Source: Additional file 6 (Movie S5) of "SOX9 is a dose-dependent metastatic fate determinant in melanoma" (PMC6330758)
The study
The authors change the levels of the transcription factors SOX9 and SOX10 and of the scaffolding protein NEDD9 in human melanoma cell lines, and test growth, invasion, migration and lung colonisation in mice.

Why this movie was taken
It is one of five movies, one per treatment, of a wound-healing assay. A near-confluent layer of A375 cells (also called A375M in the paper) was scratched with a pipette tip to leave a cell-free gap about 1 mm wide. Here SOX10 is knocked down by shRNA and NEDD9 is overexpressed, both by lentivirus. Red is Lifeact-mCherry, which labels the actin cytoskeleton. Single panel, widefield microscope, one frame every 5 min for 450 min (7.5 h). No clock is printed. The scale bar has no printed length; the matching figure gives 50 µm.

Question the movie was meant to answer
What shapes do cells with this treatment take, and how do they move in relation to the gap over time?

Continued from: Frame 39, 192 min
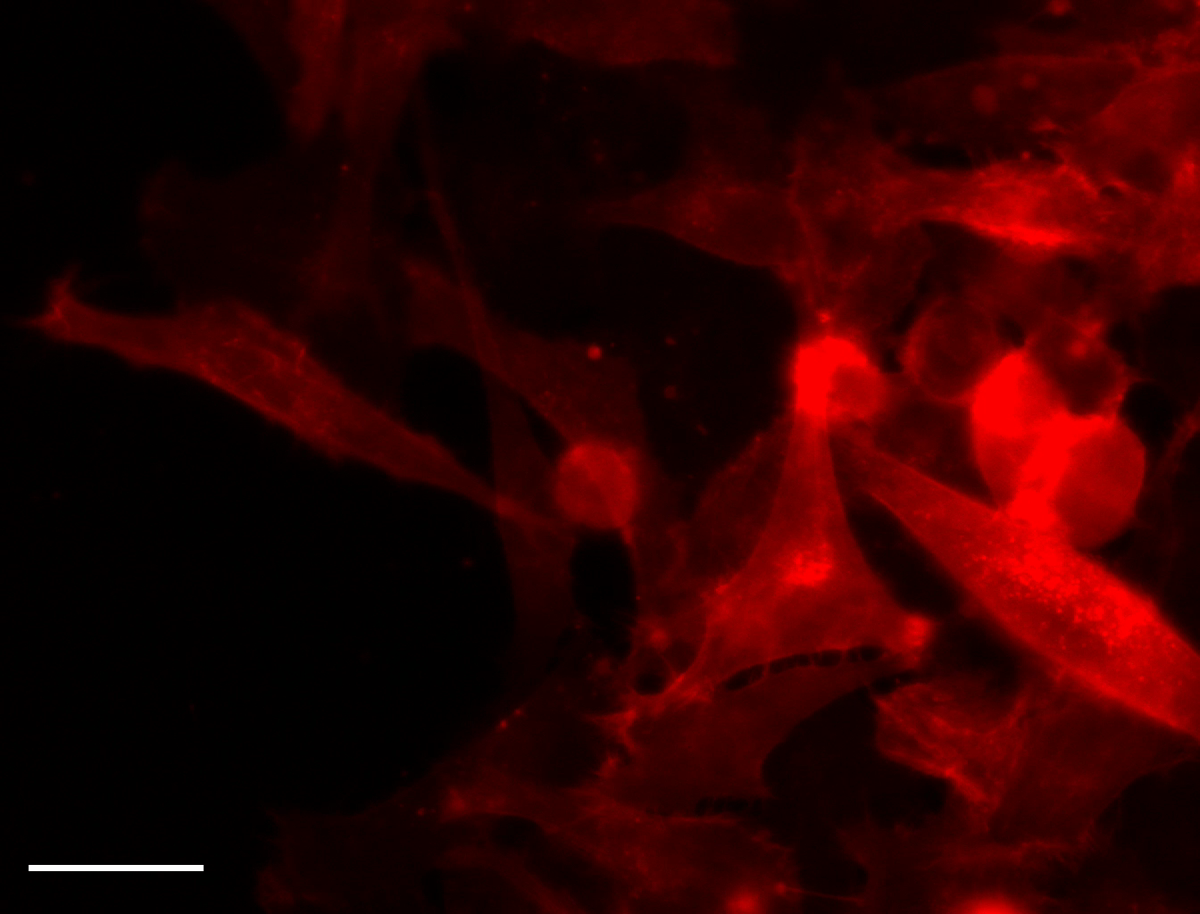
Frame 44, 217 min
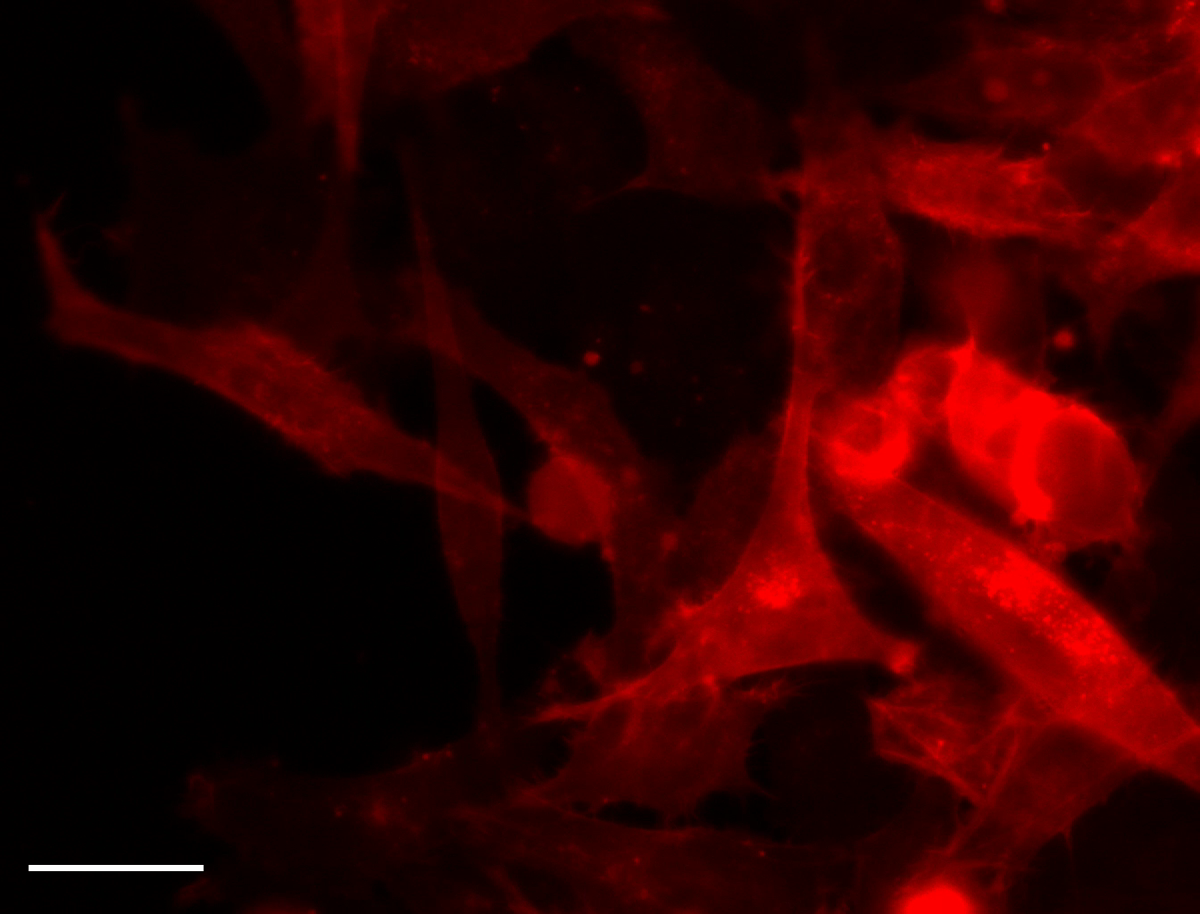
The cell in the gap now turns its outer end rather than advancing. Its old tip gives up several micrometres, while a small fork beside it grows about 30 µm along the wound, mostly after 202 min. The inner end draws back slightly and the body barely moves, supporting my view that opposing anchors limit travel.

Steadier gain comes from the thin sheet on the lower margin, which spreads another 20 µm or so gapward; its broad, gradual advance suggests Rac-driven lamellipodia. The flat margin cell crossed by the gap cell narrows into a spindle along the wound, and its opening to the round neighbour widens.

Deeper in, the lobed cell shifts about 20 µm from the triangular cell's tip, its Lifeact-rich crescent moving to the opposite side, probably as cortical contraction reorients. The sphere beside its bright neighbour persists and gains an angular edge, favouring a separate cell over a giant bleb. The strands between the two flat cells below disappear by 212-217 min, completing their separation there.

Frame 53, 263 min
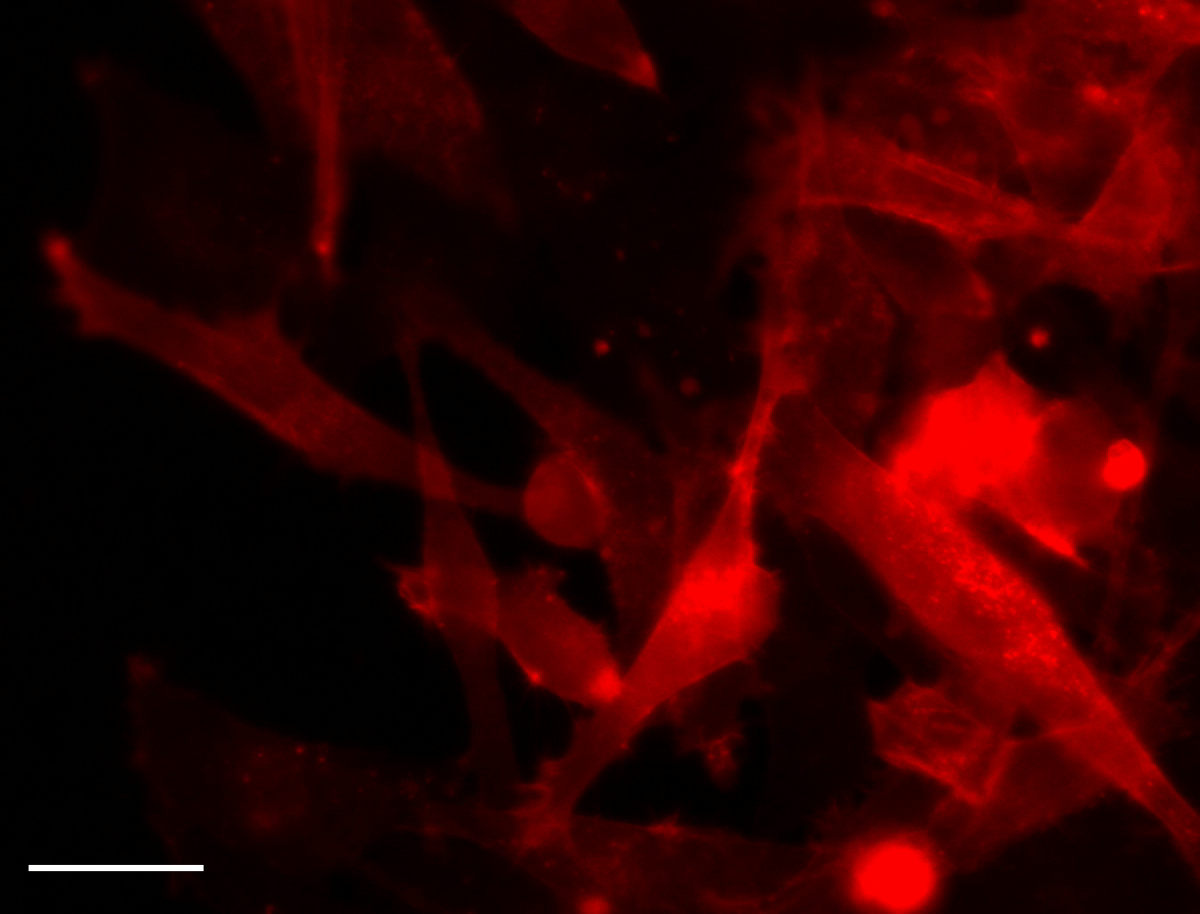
Flat cells behind the margin now turn protrusion into real displacement. A flat cell overlapped by the three-cornered cell pushes its ragged front about 50 µm gapward, mostly after 233 min; its broad rear is then drawn in by 263, leaving a Lifeact-rich knot. This front-then-rear order fits mesenchymal crawling, probably actin polymerisation and new adhesion followed by myosin-driven rear release.

The three-cornered cell lengthens its lower pole, then drops its inner corner between 253 and 263 min, becoming a thicker spindle: losing one anchor leaves a single axis. The narrow margin cell reels in roughly 50 µm of its upper tail, mainly after 243 min. The gap cell's fork collapses to a knot while its body stays put. The lower sheet gains another 15-20 µm.

Deeper in, the lobed cell moves against its bright neighbour and loses a separate outline by 263 min. Overlap seems likelier than fusion or engulfment, but blur there prevents a decision.

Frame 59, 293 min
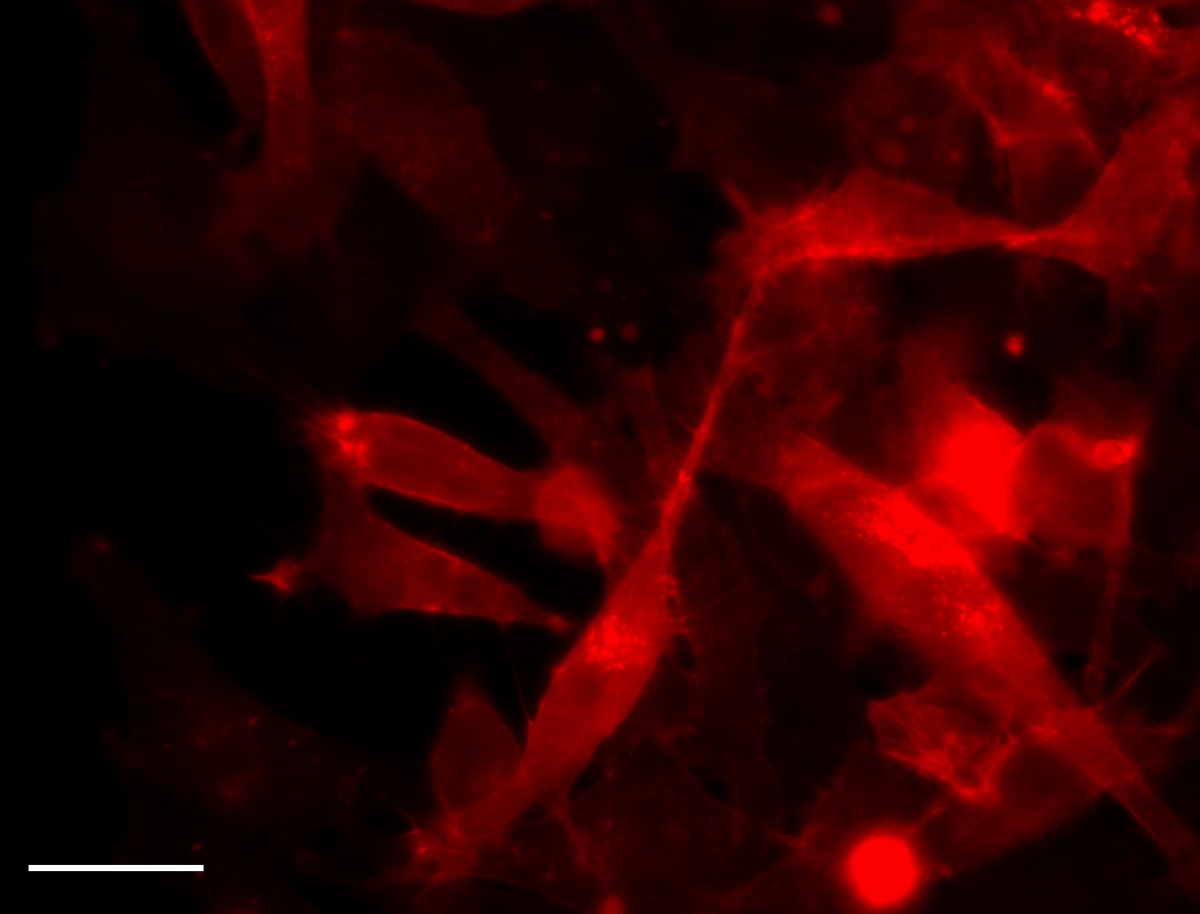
Loss of adhesions now lets stored tension decide where some cells go, and the gap cell retreats. Its Lifeact-rich outer knot pulls back about 100 µm toward the layer, roughly 60 µm of it by 273 min, while the inner end stays put. This supports opposing anchors: once the outer one fails, contraction shortens the spindle, erasing its excursion. The narrow margin cell behaves alike: its upper tail recoils about 80 µm between 268 and 273 min, leaving a small oval body, too fast for ordinary crawling.

Other cells gain ground. The flat ragged-fronted cell drops its rear knot and gradually pushes forward about 40 µm, ending in a pointed Lifeact-rich tip and a sheet reaching the gap cell's end. The formerly three-cornered cell shifts its body and lower tip about 30 µm gapward, its upper end drawn into a thin tether. There, a neighbour's edge tightens into a Lifeact-rich band by 288-293 min, probably contractile actomyosin.

The gap cell is no longer the leader. Two broad, very thin cells with little Lifeact now lie farthest into the gap, one above it and the sheet from the lower margin, which raises a point about 35 µm along the wound. The advance therefore continues past the recoil, though cell by cell.

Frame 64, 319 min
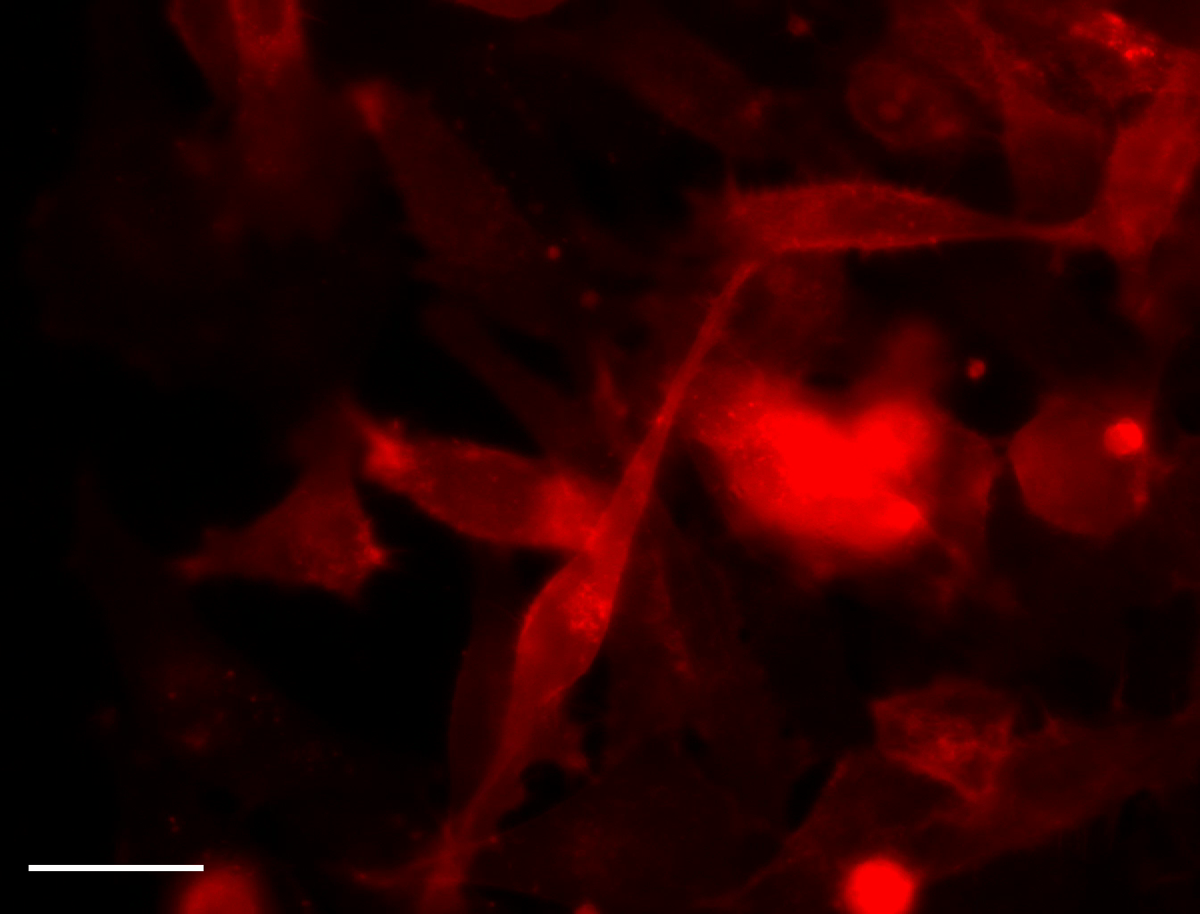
Stored tension now drives the largest single movement so far. Deeper in the layer, a big spindle cell keeps its long axis until 313 min, then loses its inner anchor and recoils by 319. Its rear end snaps in by roughly 100 µm or more while the front stays near the margin spindle, so the body shifts gapward. That speed points to adhesion failure under actomyosin tension, probably with little new protrusion. The cell becomes a thick, blurred mass overlapping its bright rounded neighbour; its brightness largely reflects thickness. Rounding for division or death remains possible, but this abrupt recoil suits neither especially well.

The ragged-fronted cell repeats its front-then-rear step more gently. It drops its rear contact with the margin spindle between 303 and 308 min, then gathers a Lifeact-rich corner as the rear gains far more ground than the tip. The gap cell shortens slightly, so its retreat has nearly stalled. A neighbour of the bright rounded cell loses its thin tail between 298 and 303 min, leaving a Lifeact-rich knot.

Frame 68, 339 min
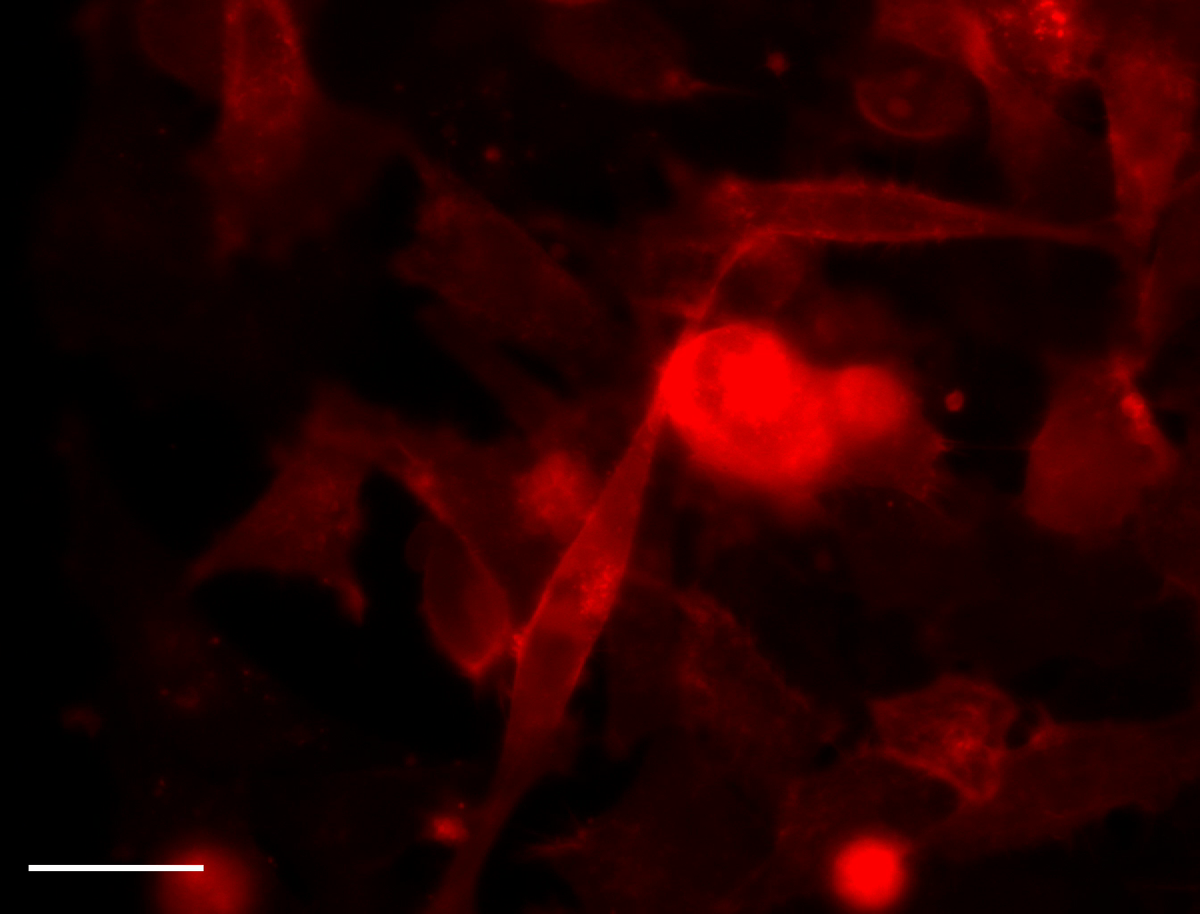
The recoiled spindle cell deeper in the layer now rounds rather than respreading. Its inner corner is drawn in by about 324 min, and by 329-334 min its ragged leading side becomes a smooth dome against the margin spindle. Cortical actomyosin tension with weak adhesion probably drives this amoeboid-like shape; mitotic rounding is possible, but no division furrow is visible. A smaller sphere stays beside it, either the overlapped neighbour or a large bleb.

The gap cell instead flattens: its outer Lifeact-rich knot disperses, and a new corner extends roughly 30 µm along the margin spindle by 329 min, suggesting fresh adhesion, though part stays thick and blurred. The ragged-fronted cell also respreads, trading its Lifeact-rich corner for concave edges, without gaining ground at its tip.

Above them, a flat cell gradually withdraws its outer point about 30 µm by 334 min, slower than the earlier recoils. Further in, another contact stretches to a thread. Outside these bright cells, the two thin, faint leading cells close on each other along the wound, leaving a narrow channel to the open gap. Shape switching thus continues behind a front that still creeps forward.

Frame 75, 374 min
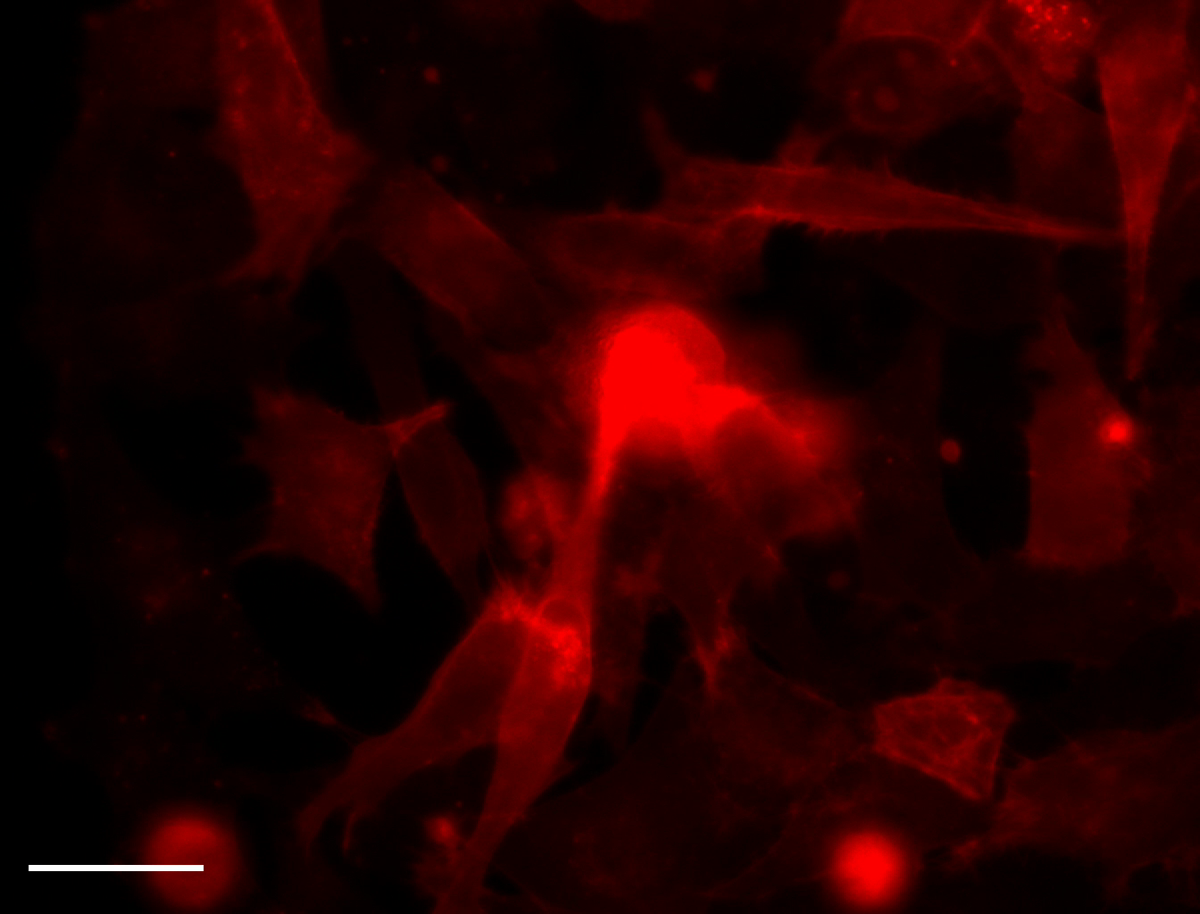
The rounded cell deeper in the layer now starts to re-anchor instead of dividing. It stays a ball until 349 min, loses its circular outline by 354, and by 374 is a compact pear tapering along the margin spindle, its body about 25 µm gapward. I see no furrow or daughter pair, so my mitotic reading weakens; reversible cortical contraction followed by new adhesion fits better. A dimmer sheet emerges behind it as the smaller sphere loses its outline, probably the once-overlapped neighbour.

At the leading edge, the two thin, faint flat cells meet by about 359 min, sealing off bare patches behind a continuous front. A smooth round cell sits over the lower one, perhaps loosely attached.

The margin spindle's upper tether thins and breaks between 369 and 374 min. Lower down, a second leg points into the gap by 354, sharing a Lifeact-rich border with the first. Appearing within five minutes as focus dropped, it may be a thin neighbour revealed rather than fast protrusion.

Above, a flat cell withdraws its outer point by 349-354 min, then re-extends by 364. The ragged-fronted cell pulls its gapward tip back about 15 µm, ending polygonal with concave edges: adhesion turnover without lasting advance.

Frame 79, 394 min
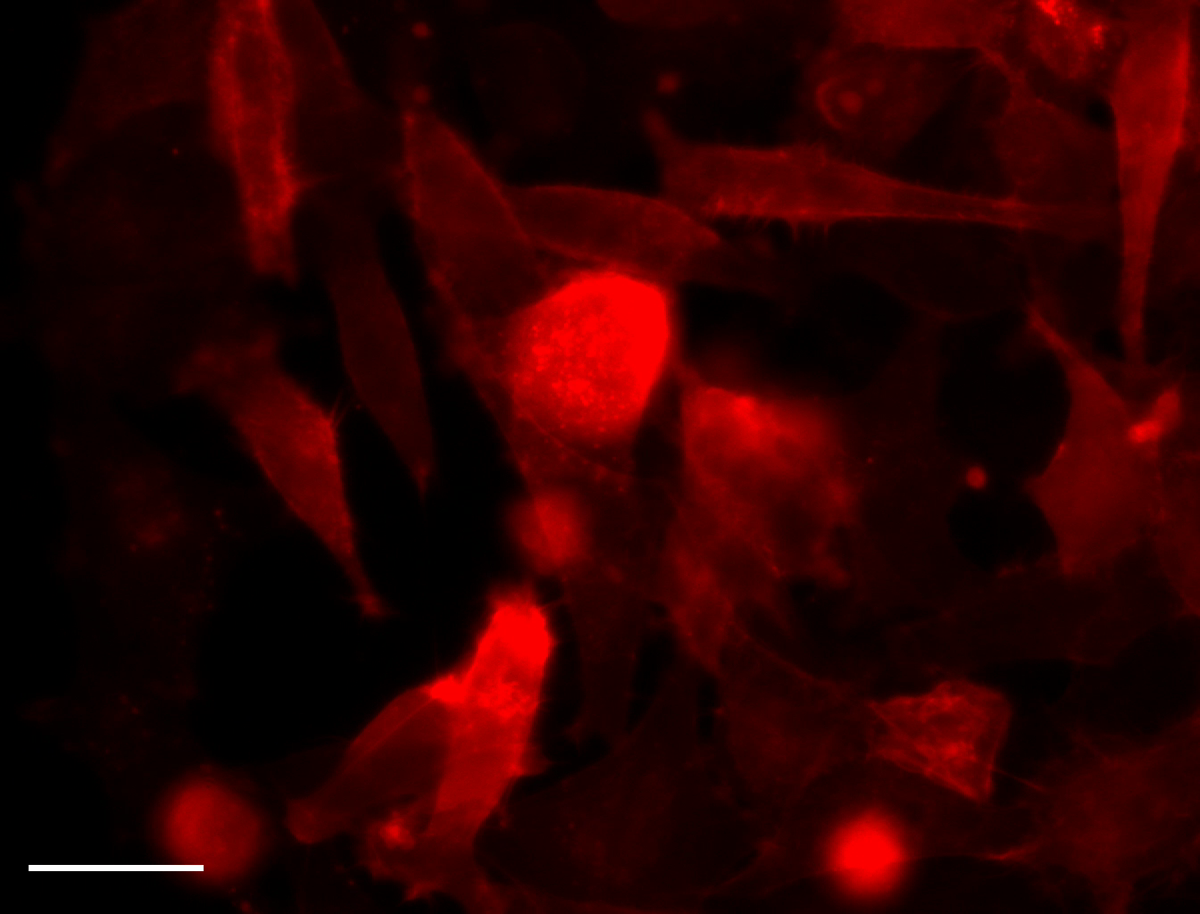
The re-anchoring I described for the rounded cell fails before it spreads again. The stalk linking it to the margin spindle is lost between 374 and 379 min, leaving a ball above and a Lifeact-rich knob on the spindle, so part of that stalk may have been the spindle's own tail. Released tension probably drives both changes. By 389 min the ball broadens toward the gap behind a straight inner edge, about 20 µm gapward overall and undivided, though lower focus sharpens its puncta.

Nearby contacts also fail. The ragged-fronted cell loses its Lifeact-rich junction with a dim neighbour between 384 and 389 min and becomes a spindle, its outer end some 20 µm farther gapward. The neighbour's inner tip withdraws about 30 µm, its last thread disappearing by 394 min. One margin leg then draws its upper end into a Lifeact-rich knot independently of the other, favouring two overlapping cells. Actomyosin contraction probably reshapes these cells as adhesions yield.

